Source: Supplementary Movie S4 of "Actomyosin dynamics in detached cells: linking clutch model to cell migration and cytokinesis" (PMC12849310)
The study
The authors film Dictyostelium discoideum cells that cannot adhere to the surface beneath them (talin A/B double-null cells, cells in EDTA, or cells on Lipidure-coated glass), held gently under an agarose block. Earlier work had reported that actin and myosin II in the cortex, and bulges of the cell surface, move rearward in detached cells; here they ask what drives this.

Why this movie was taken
It is part of the inhibitor tests. A cell expressing GFP-lifeact (green, labels actin filaments) is treated with latrunculin A, a drug that depolymerizes actin (1 µM final). Single confocal view, optical section about 1 µm thick. The exact strain and detachment method are not stated for this movie, and it is not stated whether any frames precede the drug. No clock or scale bar is visible in the first and last frames; the methods give intervals of 0.2–10 s for imaging in general. The side bearing the pseudopod is called anterior.

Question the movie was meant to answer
What, if anything, does latrunculin A change in the cortical actin, its movement and the shape of the cell?

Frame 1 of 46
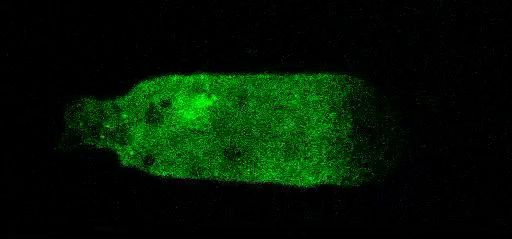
This is a single Dictyostelium cell that cannot grip the surface beneath it, so its own actomyosin cortex and the light confinement of the agarose set its shape. The cortex is a thin actin meshwork under the membrane. Actin polymerizes at the anterior, and earlier work found that cortical actin and myosin II move rearward in detached cells, carrying surface bulges with them. Latrunculin A binds actin monomers and blocks polymerization, so filaments that turn over are not replaced. The test is whether cortical flow and cell shape depend on that supply.

At this point the cell is still strongly polarized: a long, nearly parallel-sided body narrows through a neck into a small lobe at one end, a shape that a tensed cortex could hold. Lifeact is spread grainily through the body, with one dense patch, probably an actin-rich assembly, near the necked end and a few puncta in the lobe. The rim is barely brighter than the interior, either because this thin section grazes the cortex or because the drug has already thinned it. Dark round gaps are probably vacuoles. The opposite end fades into a dim zone, perhaps an actin-poor protrusion or membrane leaving the focal plane. One frame cannot establish which end is anterior, nor any flow.

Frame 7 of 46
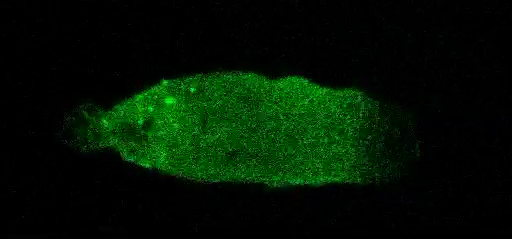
The cell is still making surface bulges at its wide, dim end and moving them toward the neck, so the cortical machinery appears active. A shoulder forms beside the dim end, and the notch behind it shifts steadily neckward while a second shoulder forms in its place. A step and a small lifeact-rich spot on the opposite flank travel the same way. This makes the dim end, which also extends slightly, the probable anterior and the necked lobe the rear; the movement matches the rearward flow reported in detached cells. Either latrunculin has not yet taken effect, or enough cortical actin remains to support it.

The rear half of the body also tapers, perhaps by contraction. The dense patch fades within two or three frames, then transient patches and finally discrete puncta appear nearer the neck. Filament turnover or redistribution could explain this, as could structures leaving the thin section. The modest dimming of the body alone does not show depolymerization, since bleaching could contribute.

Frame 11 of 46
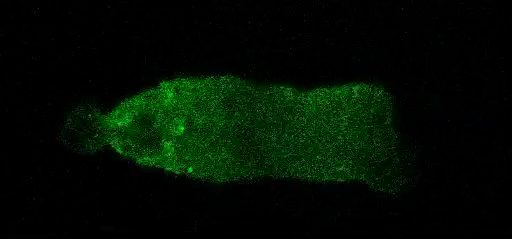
The cell is still sending surface bulges rearward, so its cortex has not lost the ability to transport them. On one flank, two successive steps move toward the neck at a similar, fairly steady pace, while the flank ahead of the second rises into a new bulge. The neck and rear lobe barely move and the front gains no net ground, so this movement runs along the cell surface and does not simply reflect the whole cell shifting. The anterior end becomes blunter as lifeact-labelled cytoplasm fills part of the dim zone, and a faint protrusion spreads from one corner.

Lifeact fades more in the anterior and middle than near the neck. Uniform bleaching would not explain that difference; actin carried rearward or weaker assembly at the front could, as could tilt through the thin section. Near the neck, patches come and go between frames around a dark, probably vacuolar, region, suggesting continuing actin turnover or movement through the section. Any latrunculin effect remains incomplete.

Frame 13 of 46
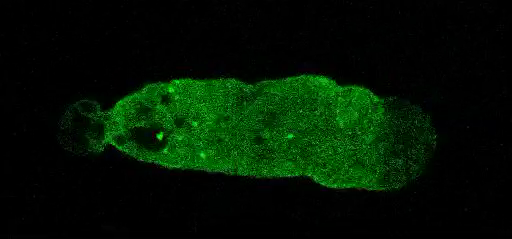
The cell is still extending its front and carrying bulges rearward, so latrunculin has not stopped cortical transport. The notches on both flanks move toward the neck while the neck stays put, and a new shoulder appears on one flank. They shift about three times as far in the second step as in the first, on both flanks alike. The body also brightens and sharpens abruptly there, so a longer pause, with refocusing, is a more likely reason than faster flow.

The anterior dim zone spreads across the front and rounds into a smooth, lifeact-poor cap bounded by the brighter body. This could be a bleb, where membrane lifts off the cortex under internal pressure, or a thin protrusion partly outside the section.

With the sharper section, the rim of the body becomes modestly brighter than its interior, so a filament-bearing cortex is present. Lifeact now looks fairly even along the body, so the earlier anterior fading was probably focal tilt and not actin loss. Near the neck, a dense patch flares and is gone one frame later, leaving vacuoles, one with a bright spot at its edge.

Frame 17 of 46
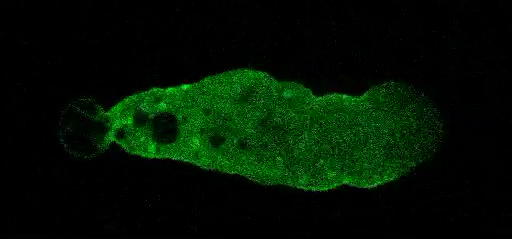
The cell is still making bulges at its front and carrying them rearward, so enough actomyosin remains to drive cortical transport. Notches on both flanks move toward the neck at a similar, fairly steady pace, and a rounded swelling rises at one anterior corner, with a new notch behind it. The tip gains little and the neck stays fixed, so the surface shape is moving along a nearly stationary cell. The large bulge moves rearward as the notch behind it flattens and the region next to the neck narrows. Contraction there may be pushing cytoplasm forward, though this is not shown directly.

The anterior cap fills with lifeact signal over several frames. That gradual filling favours a thin protrusion thickening or entering the section over a fresh bleb, which diffusible lifeact would probably fill quickly. Short stretches of brighter rim beside the bulges suggest cortical filaments persist. Near the neck, patches still come and go around vacuoles. No clear latrunculin effect is visible yet.

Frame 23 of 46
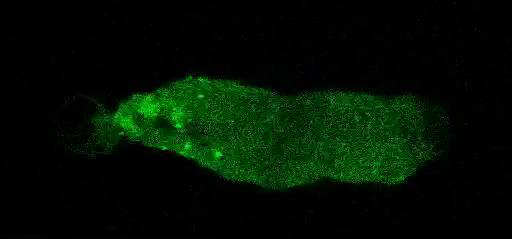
The cell keeps carrying bulges rearward, so cortical transport persists, but actin now gathers more strongly at the rear. The notch behind the anterior swelling moves steadily toward the neck and grows shallower by the last frames, while a bulge on the opposite flank travels the same way. The large older bulge moves less as it nears the neck, and the tip gains little.

Lifeact puncta line the rear flanks, then dense patches build beside the neck and around the vacuoles, brightest one frame before the last. Cortical flow could deliver filaments there, or new actin could assemble locally; latrunculin clumping the remaining filaments is also possible. The vacuoles blur and shrink at the same time, so the section has probably shifted toward another level of the cell, which could itself reveal patches.

Lifeact-labelled cytoplasm also enters the base of the rear lobe as its outline breaks up, perhaps pushed through the neck by contraction. Lasting cortical depolymerization is not evident: the rim dips briefly in frames 18–19 while the vacuoles stay sharp, then is strongly enriched in frame 21, about 30% brighter than the interior along the flanks. It blurs afterward together with the vacuoles.

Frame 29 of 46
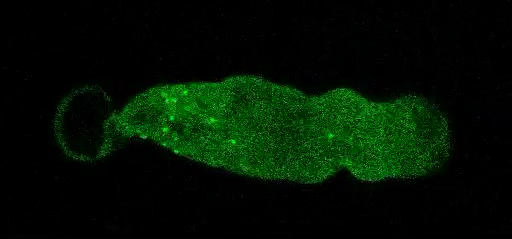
The cell is still building bulges at its front and carrying them rearward, now with deeper indentations, so latrunculin has not collapsed the cortical machinery. A bulge on one flank and a notch on the other, formed where the anterior cap fills, travel toward the neck at nearly the same steady pace while tip and neck hardly move. A second notch follows the bulge by the end. Because bulge and notch face each other, this is not a simple encircling constriction. In other non-adherent Dictyostelium cells, curvature waves also run rearward along roughly alternating sides and are absent without myosin II (PMC3305346), so moving patches of contractile cortex would fit. Lifeact looks slightly denser at the notch base, tentatively supporting that.

The dense rear patches break up into scattered puncta, so that accumulation was transient. Turnover, dispersal or a focal shift could explain it, not specifically drug-induced clumping.

The rear lobe, earlier a faintly outlined dark chamber whose outline then nearly vanished, regains a brighter lifeact rim around its dark interior. It therefore probably contains a large vacuole wrapped in a thin cytoplasmic or cortical layer, which moved back into the section or filled with lifeact from the neck.

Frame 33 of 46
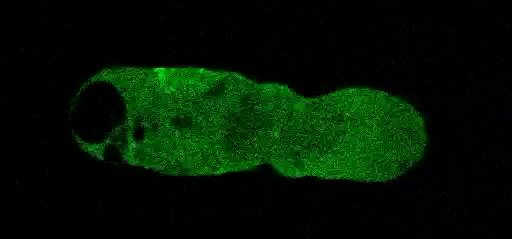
The cell abruptly loses its rear constriction and rounds up there, the first shape change that could reflect latrunculin weakening the cortex. The neck first fills with vacuole-bearing cytoplasm, then opens over the last two frames until the rear is at least as broad as the body. Both ends draw inward, mostly in the final frame, as the rear widens, so cytoplasm has probably been redistributed, although a focal shift may exaggerate this. Release of local contraction, with surface tension then shortening the cell, would fit. The large vacuole now sits in continuous rear cytoplasm, supporting its earlier identification.

Until the front begins to withdraw, actin itself moves rearward: two lifeact puncta in the mid-body travel toward the neck in step with the nearby notch, about 4% of the cell length per frame, while the tip is still nearly fixed. They probably lie in cortex grazed by the section, although actin on moving vesicles is possible. In the final step the notches on both flanks move only slightly farther than the tip retreats, so most of that shift could be the whole front withdrawing.

The front becomes a smooth dome with no new bulge, which could mean weaker assembly there. The puncta fade, consistent with depolymerization or a changed section, but a bright patch appears on one rear flank, so filaments remain or are regrouping.

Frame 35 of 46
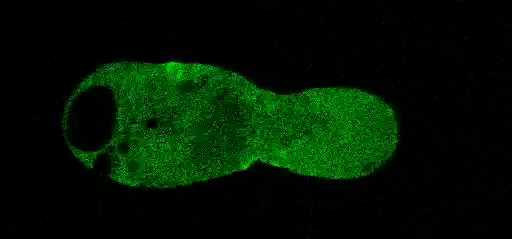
The cell has stopped extending its front and is shortening, as expected if latrunculin is starving the front of new filaments, though a normal pause in protrusion or a polarity change could look the same. The anterior dome retreats steadily over both frame steps and forms no new bulge, while the rear widens and pushes slightly outward. Several vacuoles shift rearward, so cytoplasm is probably moving back through the waist into a rear whose cortex yields more easily.

On one flank, the notch retreats at the same pace as the tip, so its movement no longer clearly shows cortical transport. The opposite notch moves much less, and the small bulge behind the first one smooths away; traveling bulges may be dying out.

Some filaments remain: the rear-flank lifeact patch persists without moving rearward, and a bright spot builds beside the sharper notch. The waist even narrows slightly, by 5–10%, partly because the two notches come to face each other. Residual contraction could be tightening it, but myosin is not labelled.

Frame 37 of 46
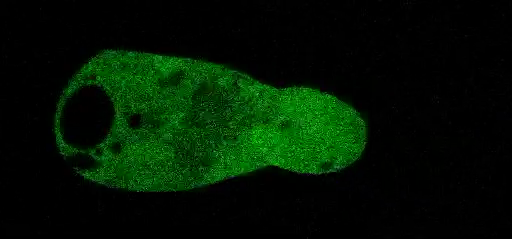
The cell is now emptying its anterior lobe into the rear, as expected if latrunculin has weakened the cortex that kept it elongated. The tip retreats faster in the second step than in the first, while the rear widens and edges outward and small vacuoles move rearward, so cytoplasm is probably flowing back through the waist. A spontaneous polarity reversal could also do this, but no new protrusion appears at the rear.

Bulge transport has lapsed in this section: no new bulge forms, and the sharper notch opens and drifts slightly toward the tip while the opposite one ends near where it began. The waist holds its width for one step and then opens, so any residual contraction there has given way.

The spot beside the notch disperses and the rear-flank patch fades. The rim, up to about 30% brighter than the interior earlier in the movie, is now no brighter than the interior even though the vacuole edges are just as sharp. That points to loss of cortical filaments more than to blur, though a section at another height could contribute. The distribution of lifeact has also reversed: the front, once similar to the rear or dimmer, is now about 1.5 times brighter. That signal is diffuse, so probe released from filaments, a thickening lobe or a focal shift could contribute.

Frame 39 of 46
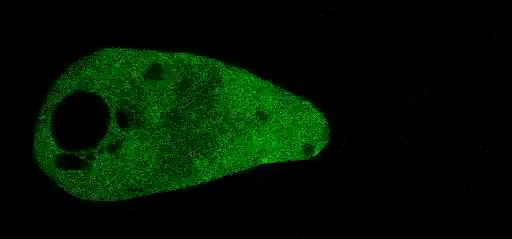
The cell has nearly emptied its anterior lobe: the waist is gone on one flank and only a shallow dent remains on the other, leaving a smooth teardrop. No constriction is being maintained against internal pressure, which fits a cortex weakened by latrunculin.

The rear becomes the more active end. The tip retreats quickly and then slows, while the rear margin advances faster in the second step, so the cell first shortens and then shifts rearward at nearly constant length. The rear edge outruns the large vacuole, thickening the cytoplasm behind it, and small vacuoles from the former lobe also move rearward. This points to cytoplasm flowing into a yielding rear. The steady rear advance makes polarity reversal more plausible than I suggested earlier, but the margin is broad and lacks lifeact enrichment, favouring passive expansion.

The large vacuole becomes rounder, perhaps as squeezing eases. No bulge travels along the flanks. A small lifeact spot beside the tip vacuole suggests residual filaments, though it appears in only one frame.

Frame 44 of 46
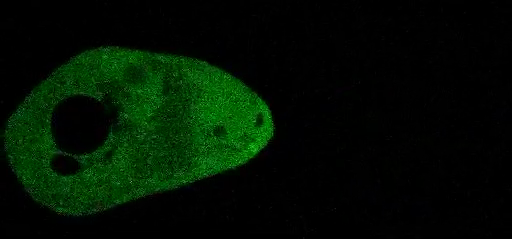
The cell is relaxing toward a shorter, rounder shape, as expected if latrunculin has left too little cortical actin to hold it elongated. The tip retreat slows progressively and is slight in the last step. The rear advance drops early and then creeps on until the margin reaches the image border in the last frame, where its motion can no longer be judged. The tip covers more ground, so the cell shortens and widens. A gradually slowing shape change fits passive relaxation, though it does not exclude polarity reversal; a rear margin still lacking lifeact enrichment also favours relaxation. Vacuoles in the front half move rearward while the large one stays put, so the cytoplasm behind it thickens as material flows back.

The last dent smooths away near the tip, and no bulge travels along the flanks; one rear flank only swells modestly in the final step. The rim stays level with the interior while the vacuole edges remain sharp, so cortical enrichment has not returned. Filaments have not entirely disappeared: a lifeact patch near the former dent persists for several frames. It stays nearly still as the tip draws back toward it, so it shows no rearward cortical flow. Overall lifeact dims gradually, but bleaching could explain this.

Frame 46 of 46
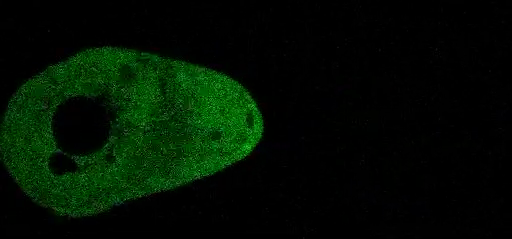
The cell is still relaxing into a blunter, rounder shape, with no sign that its polarity or bulge transport is recovering. The tip withdraws a little further in both frame steps, continuing the slow decline. One rear flank swells outward while the large vacuole holds its position, and the front vacuoles move rearward, consistent with cytoplasm settling into a yielding rear. More of the rear margin runs off the image edge in each frame, so the rear is still advancing, though by an amount that cannot be measured.

The lifeact patch near the tip persists and now drifts rearward, but more slowly than the tip and alongside the nearby vacuoles. It is probably carried with the retreating front and not by cortical flow. The rim is still barely brighter than the interior.

Overall, bulge transport and elongation continued for many frames, then failed within a few frames of each other, along with the cortical rim, as expected if they depend on actin assembly. This single cell, without known drug timing, cannot prove that latrunculin caused it.

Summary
The cell cannot grip its substrate, so its actomyosin cortex sets its shape within the light confinement of the agarose. Up to about frame 31, the cell stays elongated, with a necked rear lobe. Its anterior repeatedly forms bulges, and bulges and notches travel rearward along both flanks, mostly by 3–5% of the cell length per frame, while tip and neck stay nearly fixed. Between frames 12 and 13 the shift is about three times larger, so the recording probably paused there. Lifeact puncta in the mid-body move at the same pace as the notches (frames 13–14 and 29–32), direct though sparse evidence that actin moves rearward too. Patches near the neck appear and disperse, probably reflecting filament turnover, although focal shifts contribute.

In frames 32–33 the neck opens and the rear rounds up. In frames 34–37 the anterior retreats without making new bulges, the waist narrows slightly and then yields, and lifeact patches fade. By frame 39 the cell is a smooth teardrop, and by frame 46 it is blunter still, with cytoplasm and small vacuoles displaced rearward. This fits a cortex too weak to hold an elongated shape, but neither tension nor myosin was measured. Real times are unknown because no clock is visible.

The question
Partly answered. Cortical transport, judged from bulges, notches and a few puncta, continues through about frame 32, cannot be separated from tip retreat in frames 33–35, and has lapsed by frames 36–37. The last new notches form around frames 28–29. Elongation and the neck are lost from frame 32 onward, and bulge transport does not recover by frame 46. The cell shortens by about a third and ends smoother and broader, as expected if latrunculin removes the actin assembly that supports these features.

Cortical actin also changes. When the section is sharp in frames 13–21, the rim is up to about 30% brighter than the interior, although it varies. It is weaker in frames 31–35 and about level with the interior from frame 36, while vacuole edges stay equally sharp, so blur alone does not explain the loss. Lifeact is mostly as strong or stronger in the rear half until about frame 31, but by frame 39 the former front is about 1.5 times brighter. In the paper's movie S1, filmed without mention of a drug, cortical actin stays densest at the rear throughout, and in movie S3 bulges keep traveling along a cell that stays elongated. These comparisons support a drug effect but use other imaging methods. Diffuse lifeact and a patch near the tip remain in frames 40–46. With one treated cell and unknown drug timing, spontaneous repolarization remains possible.

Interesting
First, the neck opens while notches are still moving rearward (frames 32–33). Rear constriction may need more actin, or faster turnover, than transport does. Confidence is low to moderate, since the focus changed and the front begins to retreat at the same time. Volumetric imaging of lifeact and myosin II across latrunculin doses, with timed addition, could test the order.

Second, a bulge on one flank faces a notch on the other, and both move rearward at nearly the same pace (frames 24–29). Waves on roughly alternating sides are known in non-adherent Dictyostelium and are missing in myosin II-null cells (PMC3305346), so patches of contractile cortex might be offset around the cell. I am confident of the geometry in this section, but not of the cause. Three-dimensional imaging of myosin II and tracking of actin puncta together with surface beads would help.

Third, cytoplasm appears to drain into the former rear, whose advancing margin lacks lifeact enrichment (frames 33–44). The rear cortex may yield first, allowing pressure-driven flow. Confidence is moderate for the flow and low for the pressure. Tracking cytoplasmic particles, with blebbistatin or local ablation of the rear cortex, could separate passive yielding from polarity reversal.

